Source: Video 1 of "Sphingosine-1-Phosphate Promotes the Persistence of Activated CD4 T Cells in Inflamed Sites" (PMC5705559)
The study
The authors inject activated CD4 T cells directly into the ear skin of mice, with or without inflammation caused by LPS (a bacterial product), and study which signals affect whether the cells stay there, using flow cytometry and two-photon imaging in live anaesthetised mice.

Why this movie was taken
It is the non-inflamed control. A CD11c-YFP mouse received PBS in the ear; 24 h later OT-II T cells, made Th1 in culture and expressing DsRed, were injected into that ear. The legend says imaging was 6 h after this; the main text says 4-5 h. Red: transferred T cells. Green: CD11c+ cells (including dendritic cells). Blue: collagen, by second harmonic signal. Orange or white signal is not assigned in the legend. The cells' specific antigen is absent. Single panel; the clock runs from 0 to about 27 min 46 s over 20 frames. Scale bar 50 µm.

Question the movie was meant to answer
How do transferred activated T cells behave in ear skin without LPS, and how do they relate to the CD11c+ cells around them?

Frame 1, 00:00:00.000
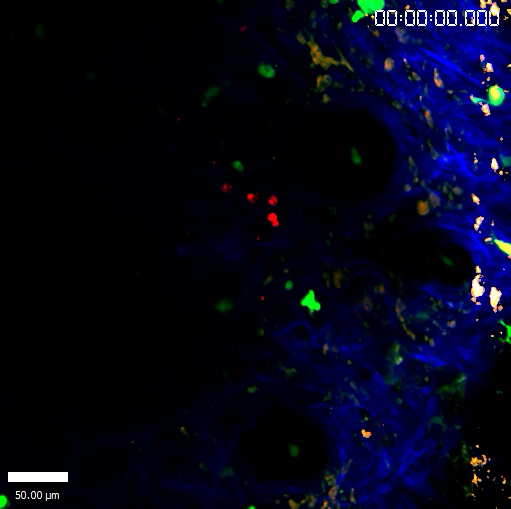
This is the dermis of a living mouse ear, a collagen mesh occupied by resident CD11c+ cells, including dendritic cells, which sample tissue and can present antigen to T cells. Activated Th1 cells reaching such tissue normally crawl through the matrix, guided by chemokines, adhesion and contact with antigen-presenting cells, and then stay, die or leave through lymphatics. Here the OT-II cells were injected directly, so entry from blood is bypassed. With neither LPS nor their antigen present, the movie probes what uninflamed skin alone makes them do.

At the start, only about four DsRed T cells are distinct, in a loose group where collagen signal is weak. Three are compact and roughly round; the lowest is two-lobed and about 13 µm long. The smaller specks could be fragments or cells mostly out of plane. The brightest CD11c+ cells, some irregular or branched, are scattered and lie apart from this group, though a dimmer YFP-positive body sits roughly 20 µm away, so no stable T cell–CD11c+ cluster is evident. Collagen curves around large dark spaces, probably hair follicles or other skin appendages. The unassigned multichannel bodies may be autofluorescent, so I don't count them as T cells. The mostly rounded shapes hint at low motility, but one frame cannot establish it.

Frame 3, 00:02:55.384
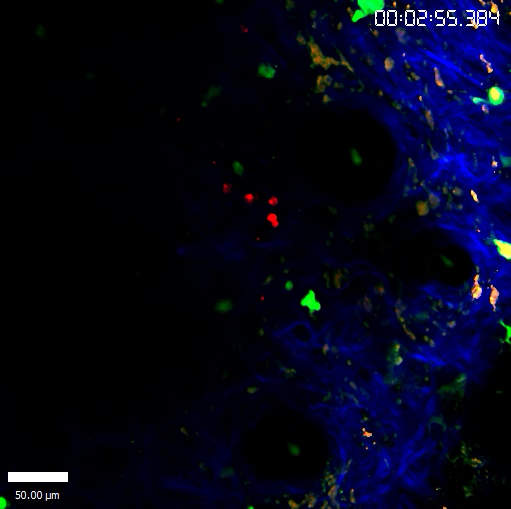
The T cells stay essentially parked over these three minutes. Three of the four keep their place and compact shape; the fourth shifts by only about 2 µm, well under 1 µm/min and close to what a wobble of the cell body would give. The surrounding collagen and follicle-like spaces hold still, so drift is not masking migration. In inflamed dermis, effector T cells often crawl several µm per minute, which would have carried them 10 µm or more. This strengthens the low-motility reading: without inflammatory cues the cells probably lack the drive to polarise, though injection damage or early death could look similar.

No T cell approaches a CD11c+ cell, and the nearest YFP-positive body also stays put, so contact with CD11c+ cells does not explain the arrest. A bright body at the tissue edge, also strong in YFP, broadens, possibly by moving into the plane. The unassigned bodies mostly dim in place, more like fading autofluorescence than cells leaving.

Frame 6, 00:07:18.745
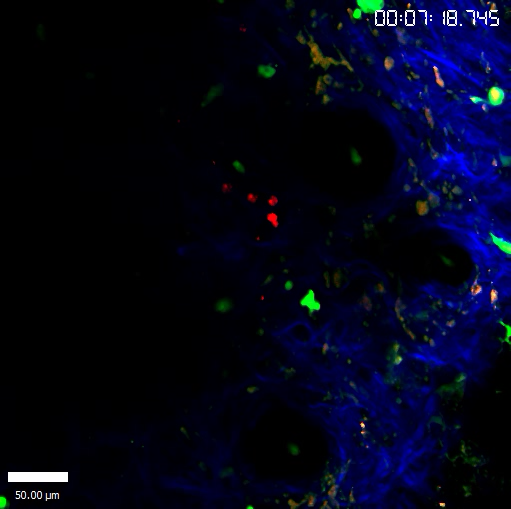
The T cells remain stalled, while a resident CD11c+ cell shows that this tissue still supports active movement. All four T cells are still distinct and compact. The same one as before has nudged about 2 µm in over four minutes, again no more than a wobble, and none polarises or closes on a CD11c+ neighbour. The branched CD11c+ cell nearest to them also holds its place and outline.

At the tissue edge, by contrast, the bright CD11c+ cell narrows and pushes a tapered tip several µm along the collagen, mostly in the first three minutes. Its earlier broadening was therefore temporary, probably reshaping or a shift in depth. Its body loses the overlapping second signal but keeps strong YFP, perhaps because less bleed-through or autofluorescent content remains in plane; this is not evidence of T cell contact.

Some unassigned bodies shrink unevenly, and one thins to a thread and vanishes, so shape change or movement out of plane probably adds to the fading I proposed.

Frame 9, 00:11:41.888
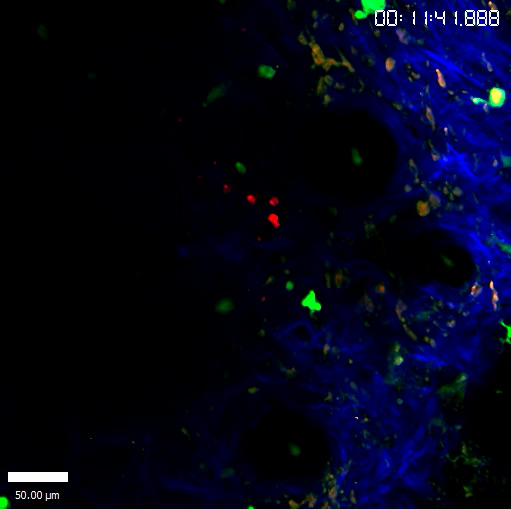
The T cells still do not migrate, now almost twelve minutes in. All four remain compact and separate, and their shifts of about 1 µm are hardly more than those of neighbouring cells, so they fit residual tissue drift. They keep most of their DsRed, a soluble protein that would leak from a ruptured cell, although the outermost has lost about a third of its signal and the upper one about a quarter. This argues against sudden lysis, but slow leakage, bleaching or a drift in depth could explain the dimming, and earlier injury is not excluded.

The CD11c+ cell at the tissue edge reverses its extension. Its tip first shortens, then the YFP dims sharply, leaving a faint stub roughly 10 µm back. The collagen around it stays sharp, so a focus shift is unlikely; the cell is probably withdrawing into another depth or beyond the field. Dendritic cells elsewhere probe tissue this way, and this excursion never reaches a T cell.

Beside a follicle-like space, one unassigned body stretches into a thin, bright strand, so it may be a motile cell and not just fading autofluorescence.

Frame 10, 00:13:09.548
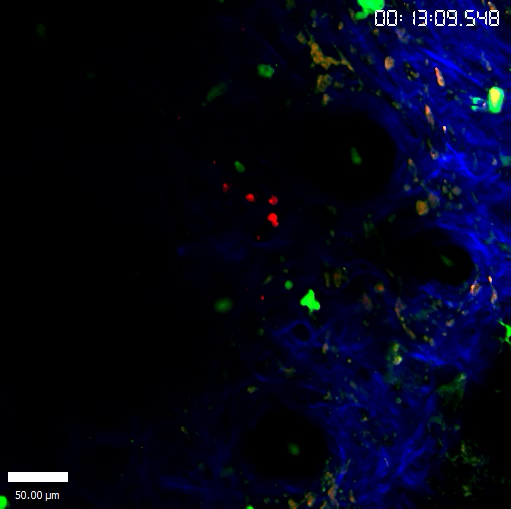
The T cells remain arrested, and no cell moves to join them. All four are still compact and DsRed-bright, and their roughly 1 µm shift is shared by stationary CD11c+ cells nearby, so it is tissue drift. None moves toward a CD11c+ cell.

Far from them, a large, strongly YFP-positive cell in the collagen-rich dermis seems to lengthen from about 16 to 22 µm and to fork its short process. Both changes fit one partial second copy of the whole cell, displaced about 6 µm, better than growth: the added prong repeats the original process and the added body repeats the cell margin. A brief jerk of the tissue, probably a breath, while part of the cell was being scanned would produce this, so I don't read it as dendritic cell probing. Its overlapping second signal may be bleed-through or autofluorescence; it does not show uptake of a T cell.

The retracting CD11c+ cell at the tissue edge fades further, completing its withdrawal from view. Beside the follicle-like space, the tip of the unassigned strand advances by 4–5 µm and draws away from a dimmer rear that stays in place. An extending process or a shed fragment would both fit, so this is not yet migration of a whole cell.

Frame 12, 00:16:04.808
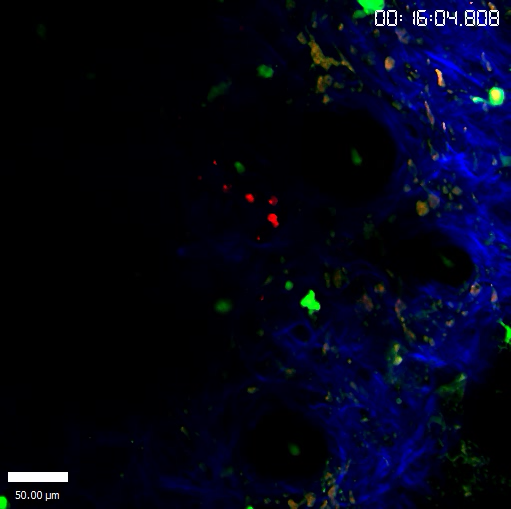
The T cells still go nowhere. All four DsRed cells keep their positions relative to stationary neighbours, and none contacts a CD11c+ cell. The outermost one fluctuates in brightness, and tiny DsRed specks near the group come and go, one of them beside a T cell at 14:37 and gone by 16:04. These are probably depth fluctuations or small fragments, so I don't count them as blebbing or new arrivals.

The large YFP-positive cell in the collagen-rich dermis is back to its single outline, about 16 µm tall, with one bulb-tipped process just as before the apparent fork. The doubling therefore lasted for one image only, which fits a passing movement of the tissue and not a cycle of extension and contraction.

Beside the follicle-like space, the bright head of the unassigned strand lies about 2–3 µm farther out at 14:37, now small and dim, and is gone by 16:04, while the rear stays put. The order suggests that a fragment or process tip left the body before dimming or leaving the plane, but nothing shows the whole cell crawling.

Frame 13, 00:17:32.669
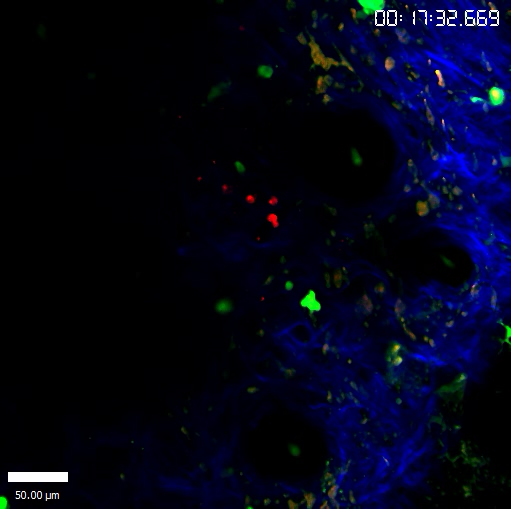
The T cells stay arrested through this quiet interval, and the CD11c+ network around them holds its shape. All four DsRed cells keep their spacing, with only small ups and downs in brightness. The lowest keeps its two-lobed outline without advancing, so I don't read that as polarisation, and none meets a CD11c+ cell.

The large YFP-positive cell in the collagen-rich dermis stays rounded and keeps its bulb-tipped process at nearly the same length. A stable cell body with a standing process suggests a resident cell that is settled in the matrix, at least over these 90 seconds.

Several thin unassigned bodies and faint DsRed specks appear or fade while the collagen texture beside them also shifts slightly. A small change in depth, for example from breathing or tissue relaxation, explains these changes better than cells arriving or leaving.

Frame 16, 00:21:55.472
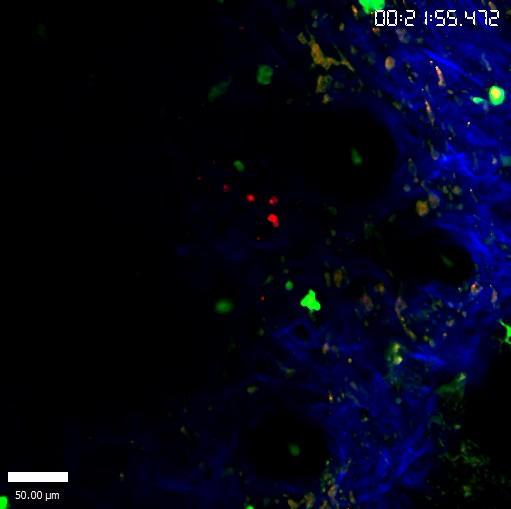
The T cells remain arrested through nearly 22 minutes: all four DsRed cells hold their spacing, with no directed displacement and no contact with a CD11c+ cell. The lowest keeps its two-lobed outline, about 12 µm long, and its centre does not advance. The DsRed that persists still argues against rupture, though the outermost and upper cells are clearly dimmer than at the start, and the signal cannot separate a living, resting cell from an injured one with an intact membrane.

The CD11c+ cells around them mostly stay as they were. One roughly 100 µm from the T cells keeps its oval outline at first, then appears about 5 µm taller on the side facing them in the last image. The added part repeats the cell's own outline, displaced about 6 µm in the same direction as the earlier doubling of the large YFP-positive cell, so a brief tissue movement during the scan is the likely cause and not a protrusion. The large YFP-positive cell stays rounded with its process in place.

Unassigned bodies brighten in place beside the follicle-like spaces, which fits a depth change or variable autofluorescence better than cell arrival.

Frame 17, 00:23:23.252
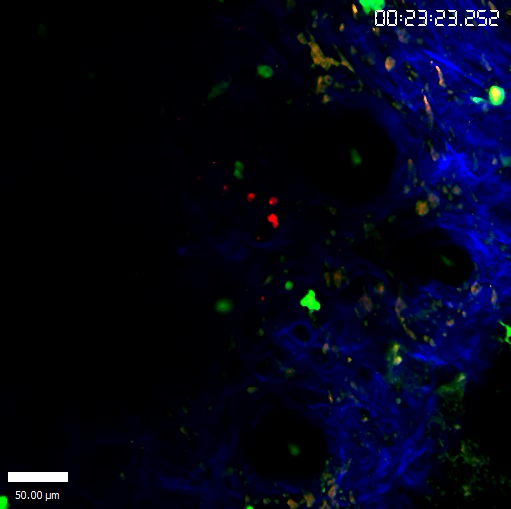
The T cells remain arrested, and no CD11c+ cell approaches them. The DsRed cells keep their spacing, and the outermost dims and looks smaller without travelling, most simply because less of it lies in the imaging plane.

The YFP-positive body closest to the group looks two-lobed for the first time, about 13 µm long, with the new lobe broadly toward the T cells. The new lobe is a near copy of the original body, placed about 7 µm away in the same direction as the two earlier one-image doublings. A brief tissue movement during the scan explains three unrelated cells doubling in one direction better than three separate protrusions, so this is not probing or attraction. Even taken at face value the lobe stops roughly 10 µm or more short of a T cell, so there is no contact.

The CD11c+ cell about 100 µm away returns to its usual single oval, as expected if its taller outline was such a copy. The large YFP-positive cell stays rounded.

Beside the follicle-like space, a thin unassigned body brightens and its tip lengthens by about 5 µm while nearby specks fade, which fits a small depth shift at least as well as movement.

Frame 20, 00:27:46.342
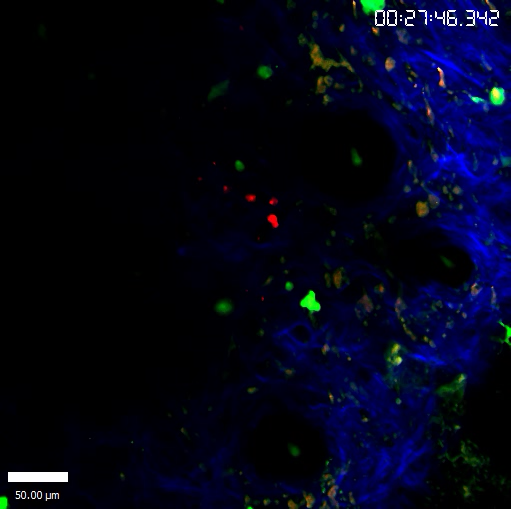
The T cells end the 28 minutes as they began: separate and parked, with no sustained contact with a CD11c+ cell. One flattens slightly and the lowest keeps its two lobes, but none advances. The outermost and upper cells finish with about half their starting DsRed signal; bleaching, depth drift or slow decline would each fit.

Their nearest YFP-positive neighbour is a single compact body again in its original place, as expected if the second lobe was a displaced copy, so nothing was recruited. The large YFP-positive cell stays rounded with its short process.

Beside the follicle-like space, an unassigned strand thins at its tip and sheds a bright speck, which moves several µm onward in line with the strand while the rear stays anchored. That fits fragmentation or a small body leaving better than a field-wide depth shift.

With antigen absent, sustained antigen-driven stopping is unlikely to explain the arrest. Missing inflammatory cues probably contribute: in the companion LPS-treated ear, cells injected in the same way elongate and many crawl tens of µm, so injection alone does not abolish movement. Four cells in one field still cannot exclude local injury, and immobility here does not show long-term retention.

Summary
In inflamed dermis, Th1 cells crawl along collagen using αv integrins [PMC5063845], and antigen on CD11c+ cells would give them a reason to stop. Here LPS and antigen were both missing, and the four distinct DsRed T cells stayed parked from 0 to 27:46. They remained compact, with shifts of about 1.5 µm or less that were close to wobble and tissue drift, and none formed a stable contact with a CD11c+ cell. The outermost and upper cells lost about half their DsRed signal, through bleaching, depth drift or slow decline.

Resident CD11c+ cells were also mostly still. One at the tissue edge extended a tapered tip by 7:18 and had largely withdrawn from view by 13:09. Three others seemed to change shape, each in one image only: a large one in the collagen-rich dermis at 13:09, one about 100 µm from the T cells at 21:55, and the T cells' nearest YFP-positive neighbour at 23:23. Each time the addition was a copy of the cell itself, displaced 6–7 µm in one direction, so brief tissue movement during scanning is the likely cause. No CD11c+ cell joined the T cells.

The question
The movie answers partly. In this field, the transferred T cells are arrested and not stably attached to CD11c+ cells: comparing 0:00, 7:18, 16:04, 21:55 and 27:46 shows the same spacing among T cells and the same gap, about 16 µm edge to edge, to their nearest YFP-positive neighbour. The one suggestive change, at 23:23, was probably a displaced copy and left them apart.

The movie alone does not show why they are arrested. In the companion LPS movie, cells injected in the same way elongate and many crawl tens of µm within half an hour, although some stay parked. Lack of inflammatory cues is therefore the better explanation, and injection alone is not enough, though local injury to these four cells remains possible. Four cells over 28 minutes cannot show whether T cells stay or leave over hours, and brief contacts between frames or outside the imaged depth could be missed.

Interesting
1. The edge CD11c+ cell extends and withdraws within about 13 minutes, while nearly all others hold still. Elsewhere, dermal dendritic cells in unchallenged ear skin crawled at about 3.7 µm/min, while epidermal Langerhans cells were sessile and dim YFP-positive dermal cells resembled macrophages [PMC2583051]. The stillness here could mean mostly sessile subsets, or disturbance by the two injections. I am fairly sure of the stillness, unsure of the cause. Deeper stacks with subset markers, compared with uninjected skin, would test it.

2. Bright unassigned bodies near the tissue edge dim sharply by 7:18, as the edge CD11c+ cell loses its overlapping signal, while similar bodies elsewhere keep their brightness. Fading is therefore local to the edge, which suggests heavier light exposure there or a shift in depth. Confidence is low. Spectral imaging, lower laser power and a neutrophil or macrophage label would separate these.

3. Tiny DsRed specks appear and disappear around the T cells, and two T cells dim slowly. They might be fragments of dying cells, or cells mostly out of plane. Confidence is low. Annexin V or a caspase reporter, with thicker stacks, would show whether arrest reflects injury.

